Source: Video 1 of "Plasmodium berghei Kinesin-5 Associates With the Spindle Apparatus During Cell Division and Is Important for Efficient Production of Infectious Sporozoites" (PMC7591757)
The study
The authors delete the gene for the motor protein kinesin-5, or tag the protein with GFP, and follow the parasite through its life cycle in mouse and mosquito. Sporozoites are the stage that a mosquito injects into a new host.

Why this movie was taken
It is the control in a sporozoite motility assay, for comparison with a kinesin-5 deletion sporozoite filmed the same way. The parasite is WT-GFP, the parental line, which has kinesin-5 and expresses GFP at all stages. Sporozoites were isolated from mosquito salivary glands 21 days after infection and placed in a drop of RPMI medium with 3% bovine serum albumin between slide and cover slip, apparently without Matrigel, which other movies use. Single panel, differential interference contrast, 63x objective; GFP is not shown. The methods give 1 frame per second for 100 cycles. The white scale bar is unlabelled; it is probably 5 µm, as in the matching figure.

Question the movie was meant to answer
Does a control salivary gland sporozoite move under these conditions, and if so, how?

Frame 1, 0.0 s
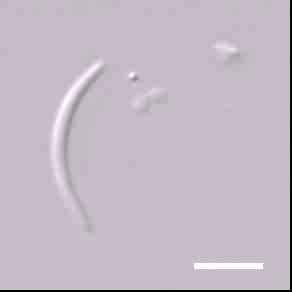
A salivary gland sporozoite is a single motile cell built to glide, without cilia or crawling protrusions, from the skin into a blood vessel and on to the liver. From other work, its apical end secretes adhesins such as TRAP from micronemes. Beneath the plasma membrane, short actin filaments and myosin A, anchored to the inner membrane complex, drive these adhesins rearward; where they grip a surface, the cell moves forward. Subpellicular microtubules run back from the apical polar ring and, with the pellicle, help keep the cell slender and curved, so on flat glass gliding sporozoites usually trace circles.

Kinesin-5 is a microtubule motor, known mainly for spindle work, and is not part of the gliding motor. This control, which retains it, sets the baseline: does a normal sporozoite glide in albumin-containing medium, which is known to stimulate motility, without a gel?

Here the parasite has the mature crescent form, about 14 µm along its arc if the bar is 5 µm. Most of its length is in sharp focus, so it probably lies along the glass. The narrower end is fainter; this may be taper or tilt, but DIC contrast also weakens where a body lies along the shear direction. One frame cannot show whether it is gliding, or which end leads.

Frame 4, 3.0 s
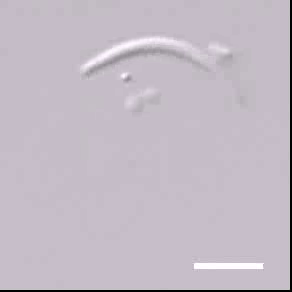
The sporozoite is gliding, rapidly and without a pause: in 3 s it slides nearly one body length and turns through about a quarter circle, bent inward toward the curve's centre. The end that was blunt and sharp leads, so it is probably the apical end. The rear closely follows the path taken by the front, and nearby particles barely shift, which argues against flow or swinging around a fixed attachment. Actin–myosin is probably hauling adhesins rearward along the whole surface, with adhesions made in front and released behind, so the curved pellicle steers the cell around.

Its speed is about 4 µm/s, if the bar is 5 µm and frames are 1 s apart; that is fast compared with the average of 1–2 µm/s reported on glass (PMC12884444). The faint rear end becomes sharp as soon as it turns to a new heading, so it was not simply tapered. Now the front few micrometres, just past the edge of a neighbouring particle, fade out; weak DIC contrast along the shear direction probably explains this, though lifting off the glass is not excluded.

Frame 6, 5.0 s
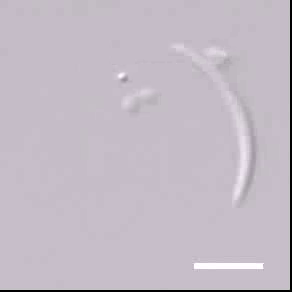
The sporozoite keeps gliding on the same curve, front first, with no visible stop or reversal. Each end advances about 3.5 µm in each second, so the cell covers half its length in 2 s and turns another 55–60°, at almost the same rate as before. This steadiness suggests that adhesion and release are balanced along the body. If the rear held on too long, the cell should stall and then jump; if grip were lost, it should drift. Rearward adhesin traffic and shedding probably maintain that balance, though neither is seen here; sporozoites whose TRAP lacks the rhomboid cleavage site move slowly and haltingly (PMC3406075). The crescent keeps its length and nearly its bend, so the pellicle probably sets the path.

The cell also touches its surroundings: as its rear half slides along the edge of the neighbouring particle, the particle turns and shifts by about 0.3 µm, while other particles keep their spacing. A glancing contact is therefore not enough to stop the motor or break the cell's grip.

The front is clear again on its new heading, and the rear tip is now faint where the front faded, which fits DIC orientation better than lifting.

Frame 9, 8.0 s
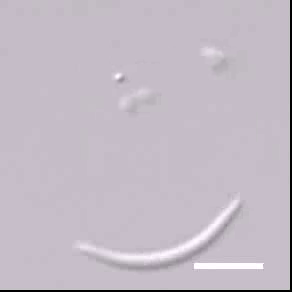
The sporozoite sustains its glide for another full body length: after 3 s its rear tip reaches almost the spot its front tip held at 5 s. Both ends advance together, about 4–5 µm each second, and the cell turns a further 95° or so, making roughly two-thirds of a circle since the movie began. At this rate a lap would take about 11 s. Front and rear keep pace and the crescent neither stretches nor buckles, as expected of a stiff pellicle carried as one piece. This shape cannot show where the pulling force acts: on soft gels, traction is largest at the sporozoite's rear and weakest at its front, and rear bonds must rupture before the cell advances (PMC12884444). The smooth glide here suggests only that any such rear bonds break promptly.

The cell has kept the same turning direction. In other work, sporozoites strongly favour one direction on glass, probably reflecting asymmetry of the pellicle and its microtubules; one cell cannot test that.

The rear sharpens once it turns, while the front fades a little on a new heading, which favours DIC orientation over lifting.

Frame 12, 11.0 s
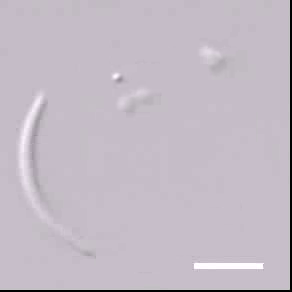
The sporozoite keeps gliding front first at its earlier pace, about 4 µm in each second at both ends, and turns another 90° or so. That brings it to roughly 330° since the start, so a lap takes closer to 12 s than the 11 s I estimated. The distance between its tips stays near 12 µm throughout, so the pellicle holds its curvature under load and its rear keeps to the front's path. The motor therefore probably works against evenly matched grip and release, with no stick-slip visible at this frame rate.

The particles and the circle have shifted together by about 1 µm since the start, so the view has drifted rather than the cell. Measured against the particles, the front is now crossing glass within about 1 µm of where the cell lay at the start. In other work, gliding sporozoites leave trails of shed CSP and TRAP; any trail here is invisible, and does not noticeably slow the cell.

The faint stretch passes from front to middle to rear while staying at one place and heading, which strongly supports DIC orientation rather than lifting.

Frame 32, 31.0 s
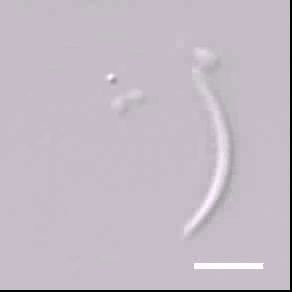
The sporozoite sustains its circular glide, going around about one and a half more times, front first, in the same direction and over nearly the same ground. It does not pause, but from about 15 to 19 s it slows from about 3.8 to 2.9 µm/s while its body passes the particle, then recovers to more than 4 µm/s by the end; the recent lap takes about 12 s. Repeated laps suggest that the actin–myosin motor and its supply of adhesins are sustained, probably by continued secretion or recycling, and that reused glass still offers grip. The slow stretch may reflect added contact at the particle or slower adhesion turnover.

On its latest pass, in the last few seconds, the cell goes by the particle without stopping or displacing it. Its rear third is straighter than the rest of the body, both beside the particle and elsewhere on the circle, while the distance between tips barely changes. The rear is therefore probably more flexible or less curved by build: in other work, the long subpellicular microtubules of P. berghei sporozoites reach from the apical ring only as far as the nucleus near the cell's centre (PMC6669926).

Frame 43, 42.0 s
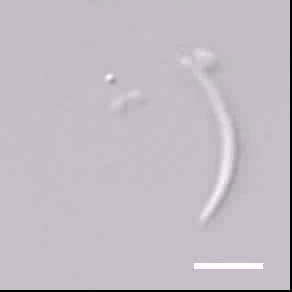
The sporozoite completes nearly one more lap, front first and in the same direction, taking about 11.5 s per circle, so after 42 s its glide shows no sign of fading. Speed is not perfectly even. Both ends cover about 4.5 µm each second over the first half of the lap, then just under 4 µm, with the slowest second near 40 s as the front half passes the particle, before partly recovering. Because front and rear slow together and the tips stay about 12 µm apart, the pellicle probably transmits any added resistance along the whole body, though one modest dip could also be fluctuation in motor or adhesion turnover.

The rear third is straighter than the middle not only beside the particle but all around this lap, so local contact or sticky glass is not needed to explain it; a tail that is less curved or more flexible than the front is more likely. The particle stays put, and the cell leaves it on a path a few tenths of a micrometre farther out. Small differences in grip can therefore probably shift the circle without stopping the motor.

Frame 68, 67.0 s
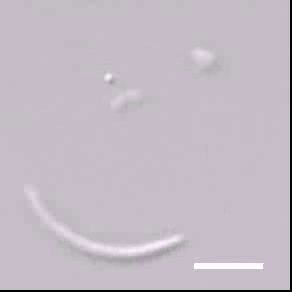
The sporozoite is still gliding front first in the same direction, and by now slightly faster. It turned about two and a third circles in 25 s, and its latest lap took close to 10 s instead of 11.5 s, an average of about 4.5 µm/s. Part of the shorter lap comes from a tighter path: the circle's radius has fallen from about 7.6 to 7.4 µm. After more than a minute the motor and its adhesins show no rundown.

Speed still fluctuates, and both ends change together. The cell is slow as it passes the particle at 50–53 s, yet on the next lap it covers more than 5 µm in the second its front reaches it. Its slowest second, little more than 2 µm near 47 s, comes on the opposite side of the circle. The particle is therefore not the only brake; uneven adhesion turnover is more likely, unless frame timing is uneven. On soft gels, sporozoite speed peaks follow drops in traction force, which suggests ruptured bonds (PMC12884444).

The rear third remains straighter than the middle around the whole circle, while tip distance stays near 12 µm. The path beyond the particle has returned about half a micrometre inward, so the circle wanders while the crescent largely keeps its form.

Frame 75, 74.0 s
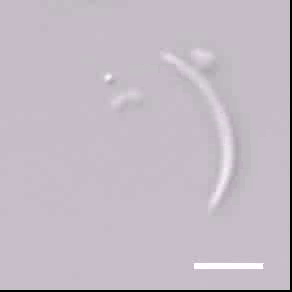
The sporozoite keeps gliding front first in the same direction, turning about 235° in 7 s, a rate of one lap in just under 11 s. The slow second at the end of the last interval was therefore brief: the cell immediately resumed about 5 µm/s. It then dipped to about 4 µm/s, sped up again to nearly 6, and in the last second advances only about 3 µm at both ends, among its slower steps so far.

These dips and recoveries at different points on the circle fit fluctuating adhesin engagement and release along the body better than motor rundown. The latest dip comes as the rear passes the particle, but the cell was fast as its front reached it, so contact is still not a consistent brake.

The rear third is already fairly straight before it reaches the particle, as elsewhere. In a LIMP::GFP line whose rear fails to detach on time, the body straightens and the distance between its ends grows (PMC5438254). Here tip distance stays near 12 µm as speed varies, so a tail that bends more easily fits better than one that releases late, and the pellicle keeps the overall crescent.

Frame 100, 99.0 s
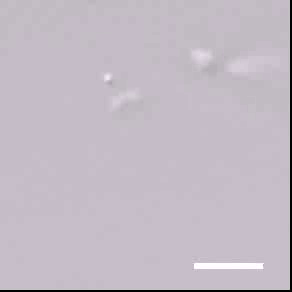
The sporozoite ends its circular glide by leaving the glass front first. It kept the same direction for roughly eight laps, but the glide had already slowed, from about 35° per second up to 84 s to about 28° per second (3.5 µm/s) until 94 s. Its circle had also tightened and moved about half a micrometre toward the particle. On the last approach the front swings about 1 µm outside the previous lap and apparently runs onto or over the particle instead of passing inside it. The part beyond blurs while the particles stay sharp, so this is real lifting, not a focus shift or the earlier DIC fading.

The rear still slides forward in focus, by about 3 µm in one second, under 2 µm in the next and about 4 µm in the third, so it probably kept some traction after the front lost its grip. The lifted front at first still curves along the circle, then by 97 s swings outward. At 98 s the rear tip reaches the particle, and at 99 s it is blurred and about 2 µm past it, so the tail has not stayed tethered where it was.

The wide last approach makes a collision likely. Weakening adhesion, suggested by the slowing, may have helped, and spontaneous loss of front adhesion is possible. No part is clearly in focus on the glass at the end, so the cell has probably detached.

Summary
A sporozoite is a single cell that glides without cilia or protrusions. From other work, actin–myosin A under its membrane drives secreted adhesins such as TRAP rearward; where these grip, the cell advances, and the stiff, curved pellicle bends its path. Here the crescent, about 12 µm between its tips, was already gliding by 3 s and circled front first, without reversing, until about 94 s. It made roughly eight laps at about 4 µm/s (assuming a 5 µm bar and 1 s frames). Laps took 12–13 s at first, 10–11 s between about 50 and 84 s, then nearly 12 s. It was slowest at 15–19 s (2.9 µm/s) and slowed again from 84 to 94 s (3.5 µm/s). The view drifted by about 1.4 µm in the first 30 s. On the glass, the circle wandered by about 1 µm and tightened from about 7.7 to 7.1 µm in radius. At 4–5 s the cell nudged a particle by about 0.3 µm and glided on. Around 95–97 s its front lifted at the same particle while its rear still slid; by 99 s only a blurred body remained, its rear tip past the particle.

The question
Yes. This control sporozoite moves vigorously without Matrigel, by sustained, one-directional circular gliding. The frames at 0, 5, 31 and 67 s show the same crescent at different places around one circle, and the kymograph shows nine regular passes. Neighbouring particles, stationary after the small shared drift apart from the one nudged, rule out flow as the cause. The movie therefore answers how this cell moves clearly, but whether controls generally do so only partly, because it follows one chosen cell. It cannot show the molecular motor. In the matching deletion movie, one sporozoite without kinesin-5 also circles continuously, at about 3.3 µm/s on a tighter circle if its bar is 5 µm; one cell of each kind cannot measure a difference.

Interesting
1. The front lifts at the particle at about 95–97 s. Its last approach swung wider near the particle than any earlier lap, so a collision probably broke its grip. But the cell touched and moved this particle at 4–5 s without lifting, and it had slowed beforehand, so weakening adhesion may have contributed. Confidence in lifting is high, in the cause moderate. Placing beads on the path and imaging contact by reflection interference or TIRF would test this.

2. The rear third is straighter than the middle on nearly every lap position, not only near the particle. The tail may be more flexible, since the long subpellicular microtubules end near the nucleus (PMC6669926), or may release late. Steady tip distance favours flexibility, because delayed rear detachment stretches the cell (PMC5438254). Moderate confidence. Curvature tracking with labelled microtubules, plus traction microscopy, could separate these.

3. Every lap runs clockwise as displayed, as does the deletion cell in the matching movie. Most wild-type sporozoites are reported to circle counterclockwise on flat supports (PMC12884444, PMC6669926), and lines with fewer microtubules more often go clockwise. Here the view may simply be from the opposite side or mirrored, as the viewing side and the surface gripped are unknown. The direction is certain, its meaning uncertain. Scoring many cells on known slide and cover-slip surfaces, including deletion sporozoites, would test it.

